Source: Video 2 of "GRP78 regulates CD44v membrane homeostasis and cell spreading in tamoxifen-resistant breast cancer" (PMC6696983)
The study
GRP78 is an ER chaperone that is also found at the surface of cancer cells. CD44v (CD44v3-10) is a transmembrane adhesion receptor isoform. The authors use biochemistry, live imaging, knockdown and antibodies to study the two proteins in tamoxifen-resistant MCF7 (MCF7-LR) cells.

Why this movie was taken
It is one of three example movies of dual-colour single-particle tracking (sptPALM, TIRF) at the plasma membrane of live MCF7-LR cells on collagen I, transfected with PATagRFP-GRP78 (red) and CD44v-PAGFP (green). Both colours were recorded simultaneously and aligned with fiducial beads. Each molecule was localised by Gaussian fitting and its positions linked between frames, so the lines are computed tracks, not raw fluorescence. Single panel, one selected example. Tracking at 30 ms per frame; no clock is printed, and one movie frame per camera frame is assumed, not stated. Scale bar 50 nm.

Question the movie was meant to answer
How does each single molecule move in the membrane over time, and how, if at all, do the red and green paths relate in space and time?

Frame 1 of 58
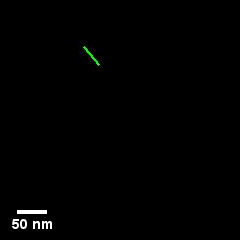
The system is the collagen-facing plasma membrane of a living tamoxifen-resistant breast cancer cell, where a single CD44v molecule is now being followed. CD44v spans the bilayer: its ectodomain binds matrix ligands such as hyaluronan, and its tail can couple to the cortical skeleton through ERM proteins and ankyrin. In endothelial cells, the spectrin skeleton tethers and confines CD44, more at the free surface than at the substrate-facing one, whereas removing hyaluronan had no clear effect [PMC7548125]. GRP78 is mainly a chaperone of the ER lumen. At the surface of several cancer lines it is mostly an external peripheral protein, partly held by GPI-anchored proteins [PMC6896222], so its motion could reveal what carries it. The experiment asks whether GRP78 and CD44v move independently, meet briefly or travel together; TIRF also reaches about 100 nm into the cell, so cortical ER GRP78 is not strictly excluded.

At the start, CD44v has one linked displacement of roughly 40 nm. If that took 30 ms, the apparent diffusion coefficient is about 0.01 µm²/s, slow for a membrane protein, but localisation error, often 20–30 nm, could supply much of it. One step cannot separate free, confined or directed motion. GRP78 has no track yet, which says only that no photoactivated copy is being followed here; dark or unlabelled GRP78 could be present.

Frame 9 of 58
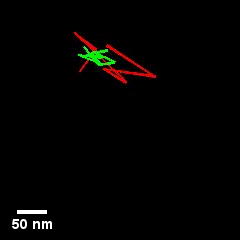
CD44v is staying in a small patch of membrane, and a GRP78 molecule is now being followed beside it. CD44v doubles back repeatedly within about 60 by 30 nm. At the diffusion coefficient suggested by its first step it should have spread roughly 100 nm by now, so it is probably tethered or corralled by cortical actin or spectrin, or by matrix, although localisation error around a near-still molecule would look similar.

GRP78 is first tracked by frame 4 and starts with steps of about 90 nm (roughly 0.07 µm²/s if each took 30 ms). It too reverses, covering about 135 by 85 nm. That is probably slow for a free lumenal chaperone and fits attachment to a slower partner, though step linking favours short moves.

GRP78 crosses CD44v's patch in one step of about 120 nm at frame 7, turns back over it at frame 8 and moves out again by frame 9. The two are then roughly 30 nm apart, within or near the combined localisation error. Proximity does not prove contact, and the larger GRP78 steps argue against a rigid complex so far, unless its localisation is poorer. A loose association, a shared compartment or chance remain possible.

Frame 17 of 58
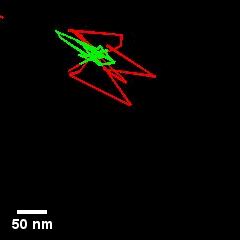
GRP78 now looks confined as well, ranging around the patch that holds CD44v. It mixes short moves of about 20–60 nm with crossings of up to 145 nm and keeps turning back, so after some 14 frames its path spans only about 145 by 125 nm; at the rate of its early steps, free diffusion would have carried it more than 300 nm. Localisation error alone is unlikely to explain the longest steps. A corral or a flexible link to a slower partner would fit.

CD44v makes one excursion of about 75 nm around frames 10–11, then returns by frame 12 to its old patch, as expected for a leaky corral or elastic tether. GRP78 swings the opposite way at that time, leaving them about 175 nm apart at frame 11, which rules out a rigid complex at that moment if the linking is right. By frame 17 both step in a similar direction and end roughly 20 nm apart, within error: one near-meeting, not proof of binding.

Part of a second GRP78 track, seen from frame 12 about 165 nm from CD44v's patch, adds no further visible step, but it shows that another copy was detected nearby, so chance overlap and mislinking remain possible.

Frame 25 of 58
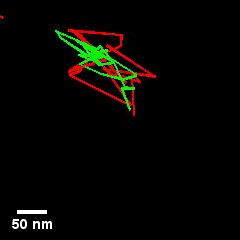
CD44v has now left its small patch, and GRP78 goes the same way at the same time, the best sign so far that the two are linked. From frame 17 to 20 CD44v takes three successive steps away, and GRP78 takes three in broadly the same direction, their ends closing from about 30 nm to 15 nm, within error. At frame 21 CD44v swings back almost 50 nm toward its patch and GRP78 also turns back, by about 20 nm as far as its partly hidden line shows. CD44v goes out again at frame 22 while GRP78 adds no clear step until frame 25, so GRP78 may have paused, blinked or lain under CD44v's line. At frame 25 both step roughly in parallel, about 40 nm for CD44v and 70 nm for GRP78, though GRP78's step may span the missing frames. They end about 10–15 nm apart.

CD44v's position, now about 110 nm from its patch centre, weakens the idea of a fixed tether and fits a temporary hold or a hop between cortical compartments. Repeated closeness across changing positions makes chance overlap less likely. A loose complex is probable, though a shared compartment could also guide both.

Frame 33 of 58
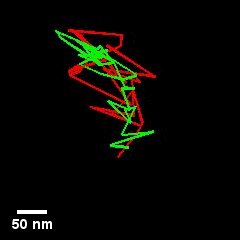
CD44v and GRP78 are now moving across the membrane together, which strengthens the case for a loose complex. At frame 26 both swing the same way, CD44v by about 40 nm and GRP78 by 75 nm, and both swing back at frame 27. Both move onward by 50–55 nm at frame 30. At frame 31 they step in different directions, but at frame 32 they turn the same way again, and at frame 33 both reverse, GRP78 by about 55 nm. CD44v is then about 165 nm from its first patch.

Their ends stay about 15 to 40 nm apart rather than superimposed, and their steps differ in size, as expected for a flexible link, large labels and localisation error. CD44v's single steps, up to 75 nm, are no longer than some it made in the first patch; what shows its release is that they now add up to net travel. That travel fits slow diffusion without a motor.

A corridor in the actin cortex could guide both, but it would not by itself make them step at the same moments. Shared cell or stage movement could, though the mismatch at frame 31 argues against it as the whole cause. The distant second GRP78 track is gone by frame 33, perhaps bleached or simply no longer displayed.

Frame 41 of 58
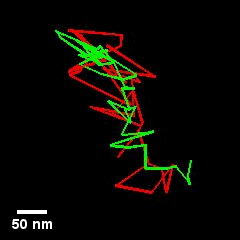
CD44v and GRP78 first travel more closely together than before, then come apart, so any link between them looks transient. By frame 36 both have turned the same corner: CD44v moves about 40 nm one way and 40 nm sideways, GRP78 about 60 nm and then 20 nm, with their ends roughly 10 nm apart. GRP78 shows no new step at frame 34, so its longer move may span two frames. Sharing a bent path in step fits a complex better than chance crossing, though a channel in the cortical actin could steer both.

From frame 37 GRP78 darts off and returns while CD44v carries on, leaving them 40–50 nm apart. By frame 40 GRP78 has doubled back and the gap is about 125 nm, too large for direct contact or localisation error. By frame 41 GRP78 turns back toward the shared path, still about 80 nm away, while CD44v lingers about 240 nm from its first patch. This divergence cannot come from shared cell or stage drift. Unbinding is likely, but a mislinked second GRP78 could look the same. A lasting, tight complex is now less likely.

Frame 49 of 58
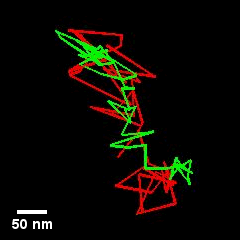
CD44v has settled into a second small patch, and GRP78 stops travelling with it, circling beside it. From frames 41 to 49 CD44v steps back and forth within about 40 by 40 nm, so it may have been caught again by the cortical skeleton or a matrix ligand, though localisation error around a nearly still molecule could look similar. Its steps, about 25 nm, are also shorter than in its first patch, so it may be held more tightly here. GRP78 makes repeated excursions with steps of about 40–80 nm but stays within roughly 65 by 90 nm. Free diffusion at that step size would have carried it near 180 nm, so it too is held.

The pair does not move in step: by frame 45 CD44v swings back toward GRP78's path while GRP78 heads away, leaving them about 80 nm apart. GRP78 comes back to within about 30–40 nm by frames 46–47, then is out again by frame 49, about 95 nm away. Its return after the gap at frame 40 shows that the separation was not final. Repeated rebinding, or neighbouring positions within one membrane compartment, fits better than one rigid complex. Both pausing together favours a shared environment at least.

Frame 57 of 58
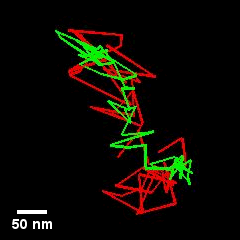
GRP78 leaves CD44v, then meets it again and moves back with it for a moment, which looks more like transient encounters in a shared membrane region than one lasting complex. At frame 51 GRP78 steps about 70 nm away, reaching roughly 145 nm from CD44v, too far for direct contact, and it starts back at frame 52. CD44v meanwhile leaves its second patch, by about 50 nm at frame 53, toward the path both came along. GRP78 arrives there by frame 54 and the two are about 15 nm apart, within error. At frame 55 both move back the same way, CD44v by about 45 nm and GRP78 by about 60 nm along a partly hidden line, ending some 25 nm apart. This is their clearest shared movement since they parted. It ends quickly: at frame 56 GRP78 carries on past the patch while CD44v stays, and by frame 57 GRP78 turns again, roughly 40 nm away.

GRP78's range since frame 41 has widened to about 140 by 125 nm, similar to its range around the first patch. Weak rebinding to CD44v, perhaps within a compartment bounded by the cortical skeleton, would explain the returns, but so would the compartment alone or a mislinked second GRP78. One selected pair cannot exclude chance.

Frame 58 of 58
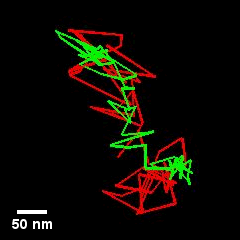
GRP78 swings away from CD44v again at the end, while CD44v stays held in its second patch. GRP78 crosses the shared path in one step of roughly 80 nm, probably ending about 75 nm from CD44v, although older track lines hide the exact endpoint. CD44v shifts only about 15–20 nm, within localisation error, so the two are not rigidly joined now. If the step took 30 ms, it corresponds to about 0.05 µm²/s, close to GRP78's first steps, yet it does not widen the range seen since frame 41. GRP78 is therefore probably mobile but confined.

Over the movie, both go from one holding area to another about 235 nm away, often stepping together along the route, then separate and re-approach. Transient, loose association explains this best, but a shared corridor bounded by the cortical skeleton or mislinked GRP78 copies could still contribute. These tracks show proximity; binding needs biochemistry, and frequency needs many molecules and controls.

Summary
CD44v, a membrane-spanning adhesion receptor, alternates between being held and moving, and GRP78 moves around it, sometimes closely aligned. Times assume one movie frame per 30 ms. Until about 0.5 s (frame 17), CD44v mostly stays in a patch of about 60 by 30 nm, with one excursion of about 75 nm. GRP78, tracked by frame 4, takes longer steps around it and is once about 175 nm away (frame 11). From about 0.5 to 1.1 s (frames 18–36), both shift across the membrane, mostly stepping together, their ends about 10–40 nm apart. GRP78 then separates by about 125 nm near 1.2 s (frame 40). From frame 41 to the end at 1.7 s, CD44v is held mainly in a second patch about 235 nm from the first, while GRP78 leaves and returns over about 140 by 125 nm; at frames 53–55 they meet within about 15 nm and briefly move back together. The cortical skeleton or matrix ligands probably hold CD44v, and GRP78 probably associates with it loosely and transiently. A shared membrane compartment or mislinked GRP78 copies remain possible.

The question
The movie answers it partly. Each molecule's motion is fairly clear: CD44v is confined, moves on, then is mostly confined again (frames 1–17, 18–36, 41–58), while GRP78 takes larger, reversing steps within a limited range. Their paths are related in space and in time: same-frame positions are closer (median about 37 nm) than positions one frame apart (43–47 nm) or six apart (over 60 nm). Their steps are correlated in transit (about 0.6) but hardly at all in the first holding period (about 0.1) and weakly in the last (about 0.3). They do not move as a rigid pair, since GRP78 diverges at frames 11, 37–40 and 45–52. Proximity within localisation error does not show binding, and accumulated lines hide some positions, so these values are approximate. One selected pair cannot show how common this is or exclude chance; the study's other two example movies are also selected co-diffusing pairs, not controls.

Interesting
1. CD44v is held at two sites with a mobile interval between them. Its steps are as long in the first patch as in transit (about 40 nm) and shorter in the second (about 25 nm), so the first hold shows as turning back and the second also as smaller steps. It could hop between cortical compartments or unbind and rebind an anchor. In endothelial cells spectrin tethers CD44 and hyaluronan removal does not free it [PMC7548125]. Confidence is moderate, because localisation error inflates small patches. Test with fixed-cell controls, latrunculin, spectrin depletion, hyaluronidase and CD44v lacking ERM or ankyrin binding.

2. GRP78 ranges over a similar area at both sites, about 145 by 125 and 140 by 125 nm, wider than CD44v's patches. A compartment of that size could contain GRP78; corrals bounded by CD44 and spectrin in endothelial cells average 0.012 µm², a similar scale [PMC7548125]. It could instead rebind CD44v repeatedly. Confidence is low to moderate. Test by depleting CD44v, imaging actin and spectrin alongside, and restricting tracking to extracellularly labelled GRP78.

3. The two step together in transit and separate more when CD44v is held. CD44v's anchors might compete with GRP78. A narrow corridor could align the paths but would not by itself synchronise the steps, and shared drift does not explain why the pair later diverges. Confidence is moderate for the pattern in this pair and low for its cause, with one transit. Test with many pairs, comparing distances by CD44v mobility state against time-shifted tracks and an unrelated membrane protein.

